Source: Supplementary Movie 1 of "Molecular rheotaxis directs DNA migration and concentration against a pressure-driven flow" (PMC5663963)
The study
The authors work on microfluidic DNA analysis. They study how DNA in a low ionic strength reservoir behaves near the opening of a glass microcapillary filled with a higher ionic strength buffer, using imaging, single-molecule counting and numerical simulation. No cells are involved.

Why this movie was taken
It is the basic side view of the capillary end. The fused silica capillary (5 µm nominal inner diameter) sits in a reservoir of HindIII-digested lambda phage DNA, a mixture of fragment lengths. In the microscope experiments, DNA is stained with PicoGreen, which fluoresces when bound to double-stranded DNA, so brighter grey means more stained DNA. Pressure is used to drive buffer out of the capillary into the reservoir; the exact buffers, pressure and switching times for this movie are unsure. Single greyscale panel, epifluorescence, 10x air objective. Methods: one image per second, movies assembled at 10x speed. No clock or scale bar is printed.

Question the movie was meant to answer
How is the stained DNA distributed around the capillary opening over time, and does this distribution change?

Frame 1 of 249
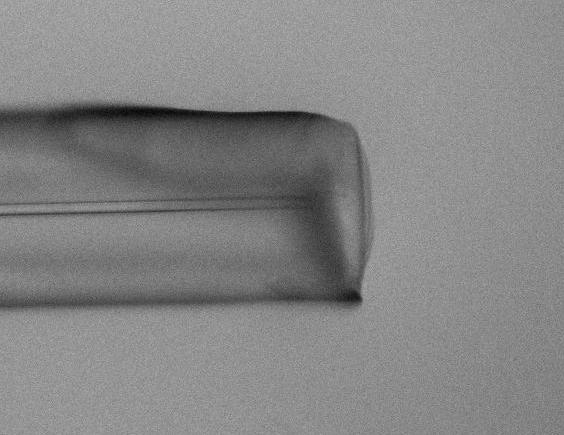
The stained DNA is still spread evenly through the reservoir, with no visible enrichment or depletion at the capillary mouth. PicoGreen signal is a uniform grey haze right up to the end face. The silica body looks darker because glass excludes DNA, and its shaded edges and slanting end are probably refraction and an uneven cut rather than DNA gradients. The two fine lines along its axis mark the narrow bore, which shows no distinct bright column of DNA.

The DNA is a mix of HindIII lambda fragments, known to run from about 0.1 to 23 kb. Each is a negatively charged coil wrapped in counterions, and longer coils diffuse more slowly. Pressure can push saltier buffer out of the bore, creating a salt gradient where it meets the dilute reservoir. Outflow alone should dilute DNA and carry it away. However, a salt gradient can also move charged polymers: unequal ion diffusion sets up a local electric field, and the gradient acts on the counterion layer (diffusiophoresis). The experiment tests how these transports balance around the opening.

This frame is therefore a baseline: either outflow has not begun, or its effect is too small to see. Later brightness changes will need care, since salt can also alter PicoGreen fluorescence.

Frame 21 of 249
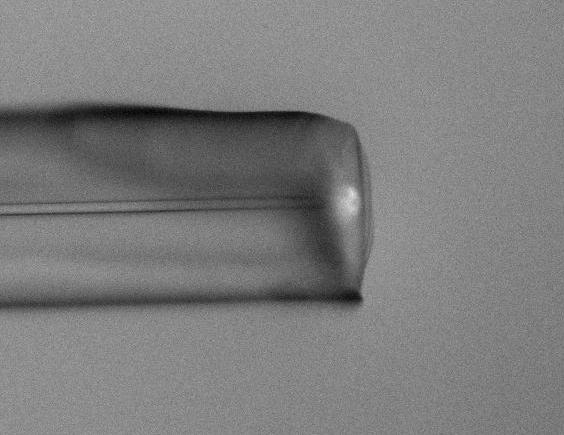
Stained DNA is now accumulating at the capillary mouth, so the salt-driven transport raised earlier is probably winning over dilution by outflow. PicoGreen signal where the bore meets the end face climbs from the first seconds, forms a recognisable faint patch by about frames 6 to 8, and gains brightness somewhat faster by frame 21, when it is a compact, soft-edged spot. So prompt a rise suggests that outflow was already running, or started at about the first frame. The spot is wider than the bore, so the DNA is probably gathering in the reservoir just outside the opening; it looks set inside the glass outline because the cut end is slanted.

Outflow of DNA-free buffer could not concentrate DNA. The salt gradient is probably pulling the coils inward by diffusiophoresis, while the outward flow, strongest at the opening, stops them entering. DNA would collect where the two speeds match, as charged nanoparticles do in a nanochannel salt gradient, where an opposing liquid flow holds them at a balance point (PMC7214416).

DNA released from inside the capillary is less likely, as the bore shows no bright column. Added salt generally weakens PicoGreen fluorescence, so it would not explain the gain. The reservoir dims slightly, but no depleted zone is visible around the spot.

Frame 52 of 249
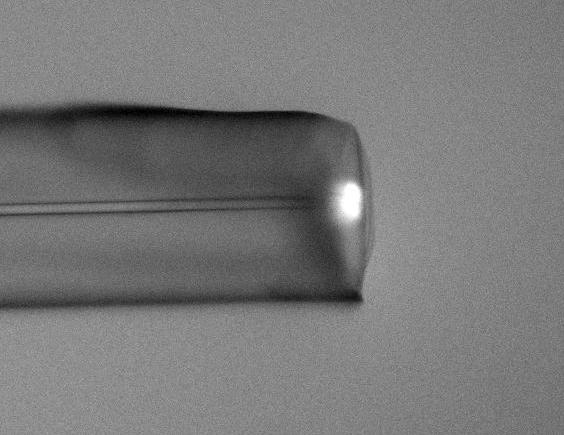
The capillary mouth keeps trapping DNA: coils are still arriving faster than they leave, so the balance suggested earlier holds but has not reached a visible steady state. The PicoGreen spot brightens progressively while staying in place, and its centre saturates from about frames 29 to 36, so the display can no longer show how much DNA is added there.

A fixed position suggests that outflow keeps renewing the salt gradient, because a single pulse of salt would spread and weaken. At a fixed brightness the spot becomes nearly twice as wide and over one and a half times as long between frames 29 and 52. Much of this is probably its soft edge brightening, so it does not measure how far the trapped DNA itself has spread. The mixed fragments form one unresolved patch, as might be expected because DNA's electrophoretic mobility in free solution varies little with length, although 10x imaging could hide sorting by size.

The bore still shows no bright column, supporting capture outside the opening. The reservoir changes unevenly: it dims beyond the end face and along one flank until about frame 36, then partly recovers, while the opposite flank brightens slightly. A lamp change or bleaching alone would not move regions in opposite directions, so slow mixing of the stained reservoir probably contributes. The loss is smallest next to the mouth, so it is not a depleted zone around the spot.

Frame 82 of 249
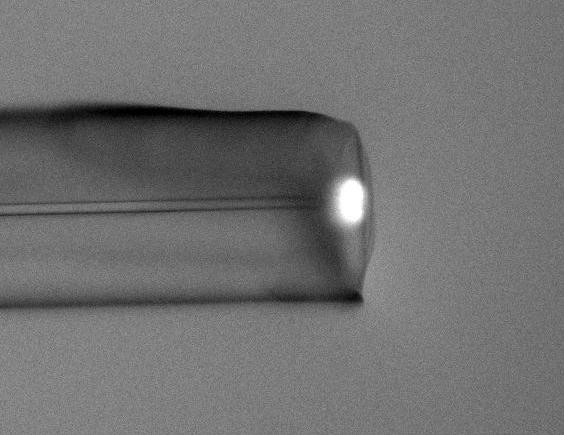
The capillary mouth is still gaining DNA: inward drift of the coils continues to exceed their loss, and the trap has not clearly filled. The saturated PicoGreen core grows by nearly a third both along the end face and outward while staying centred on the opening, so its elongated outline is kept rather than stretched. Part of this growth is probably just more of the spot's soft edge passing the display limit as DNA is added, so it need not mean that the trap itself is expanding.

The elongation along the face fits coils gathering in a cap around the emerging jet, though refraction at the slanted end could also shape it. The bore still lacks a bright column.

The reservoir dims by several percent throughout, which bleaching or a weakening lamp could explain. The light seen through the glass does not simply follow it, since one half of the capillary brightens, so slow changes in the surrounding stained fluid may also contribute. The spot grows despite the dimming, so a general increase in illumination cannot be the cause. The reservoir next to the mouth is not darker than farther away, so the large reservoir probably resupplies the trap without a visible depleted zone.

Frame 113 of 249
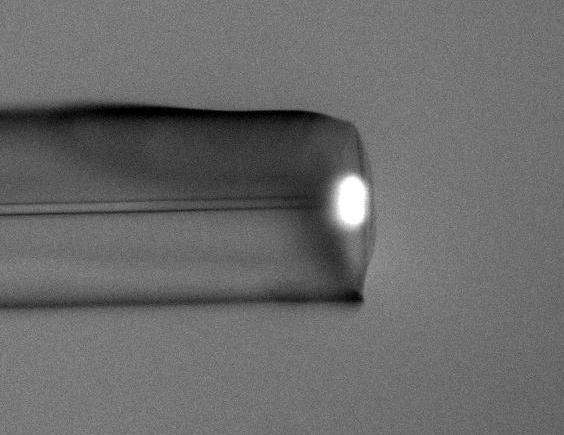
The trap at the capillary mouth is still holding its DNA and gaining more, with no sign of release. The saturated PicoGreen core lengthens by nearly a fifth along the end face and widens by about a seventh, gradually and without bursts, while the reservoir dims by only several percent. Arrival therefore probably still exceeds loss, although saturation hides whether the centre is nearing a plateau.

The accumulated DNA should diffuse outward down its own steep concentration gradient, but kilobase-long coils diffuse only a few square micrometres per second, so a compact outline alone says little. Continued gain against outflow is better evidence of confinement, probably by salt-driven inward drift. No bright plume extends from the spot into the reservoir, so the jet is not visibly carrying DNA away, though a dilute leak could be lost in the background.

DNA sticking to the glass or aggregating there could also produce a fixed, growing spot, and steady growth alone cannot exclude this. In a companion end-on movie from the same study, high flow drags a similar patch off the opening as a bright streamer and leaves the glass there almost bare. Most DNA in that patch was therefore mobile, which makes adsorption a less likely explanation here.

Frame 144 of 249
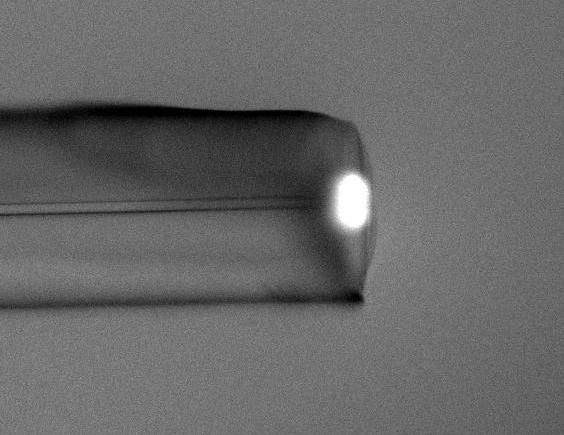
The trap at the capillary mouth keeps accumulating DNA, with no visible release or steady state. The saturated PicoGreen core grows smoothly by roughly another tenth in both width and length, while the surrounding reservoir changes by only a few percent. Supply from the reservoir therefore still probably exceeds loss, and inflow and outflow seem stable, since a marked change in pressure or salt should shift or distort the patch.

The core is now several bore widths long across the opening, so DNA is probably held beside the emerging jet as well as in front of it, although blur and overexposure also widen it. Companion end-on movies of 10 µm capillaries support this reading: there the DNA forms a patch several lumen widths across, and at doubled flow a ring with a dim centre, as expected if the jet pushes coils off the axis. Away from the axis the outflow is probably weaker, and coils may be recirculating, but single coils cannot be followed here.

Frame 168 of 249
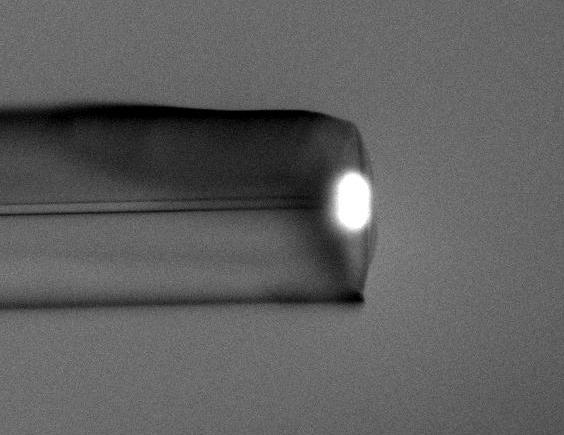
The capillary mouth still holds its DNA and probably gains a little more, with no visible release. The saturated PicoGreen core lengthens by only about 5% and widens by about 9%, with its outward growth almost entirely on the reservoir-facing side, even as the reservoir dims by nearly a tenth. Arrival therefore probably still exceeds loss, and the steady position suggests that salt supply and outflow have not changed much.

The slower growth need not mean that the trap is filling. In a soft-edged patch, the saturated boundary should advance ever more slowly even if DNA arrives at a constant rate, so core size is a poor measure of the amount captured. The slight outward growth could mean that coils are being held farther from the opening, but brightening of the patch's existing edge would look the same. The outline of the glass end also creeps slightly outward as focus drifts, which accounts for part of the shift.

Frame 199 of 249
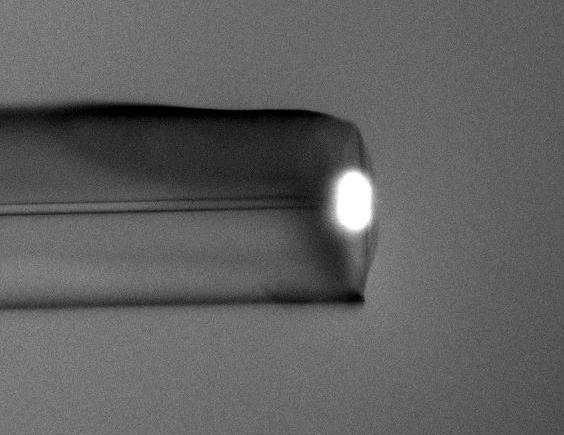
The capillary mouth still holds its DNA and is probably gaining slowly, with no visible plateau or release. The saturated PicoGreen core grows by about 5 to 7% and edges slightly farther toward the reservoir, while staying centred on the opening.

That fixed position fits a self-correcting trap. Outflow from a small opening should weaken roughly as the inverse square of distance. Salt-driven drift depends on the fractional salt gradient, and can fall off more slowly where emerging salt still dominates. Coils too close would be pushed out, and coils farther away drawn in. Such drift would also crowd coils as they approach, so supplying the trap need not leave a depleted zone around it.

The reservoir no longer dims everywhere: it darkens beyond the end face, most of all far from the capillary, while both flanks beside the shaft brighten again. Regions changing in opposite directions cannot reflect lamp output or bleaching alone, so slow mixing of brighter and dimmer reservoir fluid is likelier. The area beside the end face stays relatively bright, but this is part of a broad gradient rather than a halo centred on the opening, so weak DNA enrichment there is possible but not shown.

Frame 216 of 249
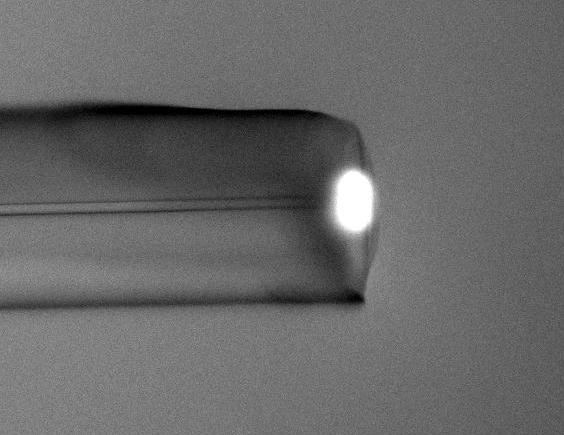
The trap at the capillary mouth still holds its DNA, but further gain is now uncertain. The saturated PicoGreen core widens by only a few percent, mostly toward the reservoir, and lengthens even less, with no shift, plume or release. The confining balance of salt supply and outflow has therefore probably not changed much.

Earlier growth occurred while the background dimmed, so extra light could not explain it. Here the glass body and the reservoir beside it brighten slightly together, so a little more illumination or stray light could push the spot's soft edge past the display limit without any new DNA arriving. Slow continued capture and a near balance between arrival and loss both fit.

Bleaching alone would not reverse, so lamp drift or mixing of fresh stained DNA probably also contributed to the earlier background changes. The bore still shows no bright column, so there is no visible sign of DNA entering against the flow.

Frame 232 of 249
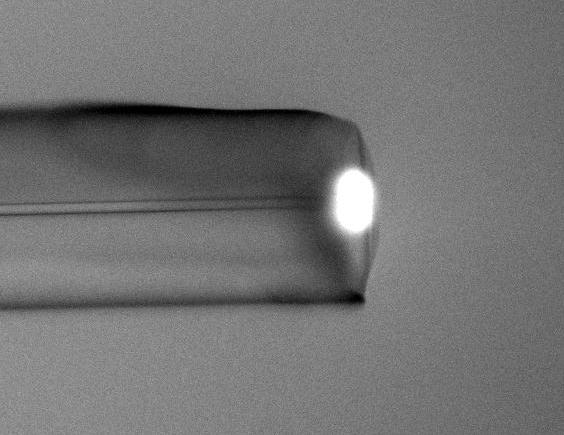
The trap at the capillary mouth still holds its DNA, and any further gain is too small to separate from the changing background. The saturated PicoGreen core grows by about 5% in length and width and stays centred on the opening. Meanwhile the reservoir and glass brighten by roughly a tenth, so extra light could again explain the growth: judged relative to the brightness of the reservoir beside it, the patch does not grow at all. The reservoir brightening is broad rather than centred on the mouth, which argues against DNA leaking from the trap as its source. Lamp drift or mixing of the reservoir is likelier.

If confinement failed, kilobase-long coils diffusing at a few square micrometres per second would move only several micrometres in these 16 seconds. That would barely broaden a patch already many micrometres wide, so diffusion alone makes this interval a weak test of trapping. Unopposed outflow is a stronger test, since it should carry loose coils away from the opening, and no plume or thinning is seen. Saturation hides the interior, however, and DNA stuck to the glass would also stay put, so this interval supports retention more firmly than its mechanism.

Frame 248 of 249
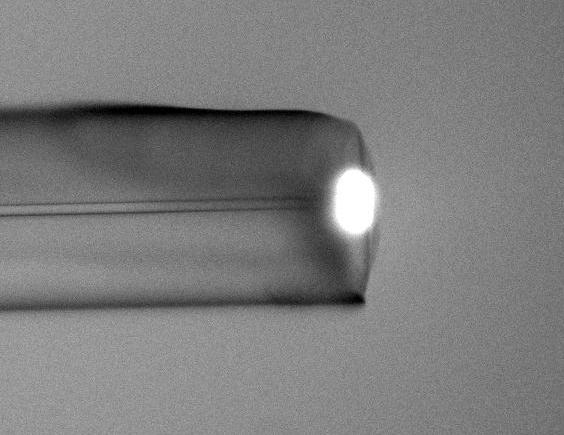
The trap at the capillary mouth retains its DNA up to this point. A small further gain is possible but not established, because the saturated PicoGreen core widens by about 7%, mostly toward the reservoir, and lengthens by about 4%, while the reservoir again brightens broadly by roughly a tenth. Judged against the brighter reservoir, the patch hardly grows. No plume or bright column in the bore appears, so there is no sign of release into the reservoir or entry against the flow.

The whole movie is better evidence of confinement than any short interval. Over about four minutes, free kilobase-long coils should spread by tens of micrometres, yet the patch stayed compact while gaining DNA for most of that time. That fits continued salt-driven inward drift opposing outflow. The DNA distribution clearly changed from uniform to concentrated at the opening. Without a flow reversal or pause here, this movie does not itself exclude adsorption to the glass, although a similar patch in the companion high-flow movie was swept off, so it is unlikely to be the main cause.

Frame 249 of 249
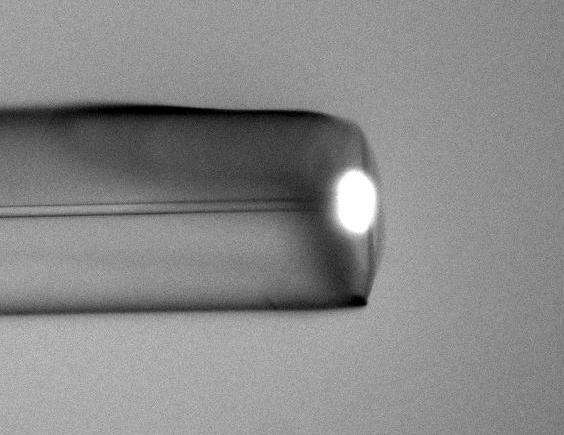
The capillary mouth still holds its DNA in the final frame, and no new transport event can be identified. The saturated PicoGreen core becomes about 6% smaller in both directions with its shape unchanged, even though the reservoir brightens at once by roughly a tenth across the field. In the same step the glass end changes outline and its edges move slightly outward and sideways. One second is far too short for DNA to move through the whole reservoir. A lamp change alone does not fit either, because the most shaded part of the glass hardly brightens. A bump, refocusing or a break in the recording is therefore more likely than release.

The patch's inner edge draws in toward the end face while its outer edge barely moves, as sharper focus or a small tilt of the capillary could produce. That fits DNA held at the opening, but does not separate coils trapped in the salt gradient and outflow from coils stuck to the glass. If a pressure change caused the jolt, some DNA could be starting to leave, but no plume appears and no later frame can test this. The main result stands: uniform DNA became concentrated at the opening and stayed there.

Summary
DNA coils from the reservoir collect at the capillary mouth, where two opposing transports probably balance. Saltier buffer leaving the bore pushes coils outward, while the salt gradient it creates probably draws them back by diffusiophoresis. Coils should gather where the two speeds match.

Taking one frame per second, stained DNA shows no enrichment at the start. PicoGreen signal at the mouth rises from the first seconds, forms a faint patch by about 5 to 7 s, is compact at 20 s, and has a centre that saturates from about 28 to 35 s. The patch stays centred on the opening and keeps growing to about 190 to 200 s while most of the reservoir is dimmer than at the start, so extra light cannot explain that growth. The reservoir changes unevenly, with some regions brightening as others dim, so slow mixing probably adds to any bleaching or lamp drift. From about 180 to 200 s it brightens again by roughly a quarter to a third, and judged against it the patch gains little or nothing more. At 248 s, an abrupt change of the glass outline and brightening of the reservoir look like a bump, refocusing or recording break. No plume, release or bright column in the bore is seen.

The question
The distribution changes from uniform to strongly concentrated at the opening, and the DNA stays there. The movie answers this clearly in qualitative terms: frame 1 shows the uniform start, frames 2 to 21 the onset, frames 21 to about 199 growth in place, and frames 216 to 248 retention.

It answers only partly how much DNA collects and whether it plateaus, because saturation hides the core and a growing saturated edge measures captured DNA poorly. It does not establish the cause. Salt-driven drift against outflow fits well, and trapping of charged particles by such a balance is known in other salt gradients (PMC7214416). But salt and flow are neither visible nor varied here, and an electric field produced by the flow itself, a streaming potential, would also need excluding. Companion end-on movies help: without flow no patch grows around a 10 µm lumen, doubled flow pushes the DNA into a ring, and high flow sweeps a patch off, leaving the opening almost bare. Outflow is therefore needed, and the DNA in that swept-off patch is mostly mobile rather than stuck, although this movie alone does not exclude sticking. Frame 249 cannot be read as release.

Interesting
1. The mixed fragments form one unresolved patch. Coils of different lengths may share nearly the same balance point, since DNA mobility in free solution varies little with length. Confidence is low, as saturation and 10x imaging could hide sorting. Single-length fragments in different labels, imaged unsaturated at higher magnification, would test this.

2. The reservoir supplies the patch without a visible depleted zone; fluid next to the mouth loses less brightness than fluid farther away. Drift that speeds up toward the mouth could draw on a large volume while barely lowering local concentration. Confidence is moderate, because out-of-focus light and an unevenly changing reservoir could mask weak depletion. Confocal profiles with a lamp reference, or tracking single coils, would test this.

3. Late growth is mainly toward the reservoir. DNA already trapped might screen or alter the local field, or add to viscosity, and move the balance point outward. Confidence is low: glass blocks growth backward, the outline of the glass end also creeps outward as focus drifts, refraction distorts the edge, and the background brightens. Short exposures at fixed focus across several DNA concentrations would test this; pausing or reversing the flow in the same capillary would also separate mobile from adsorbed DNA.

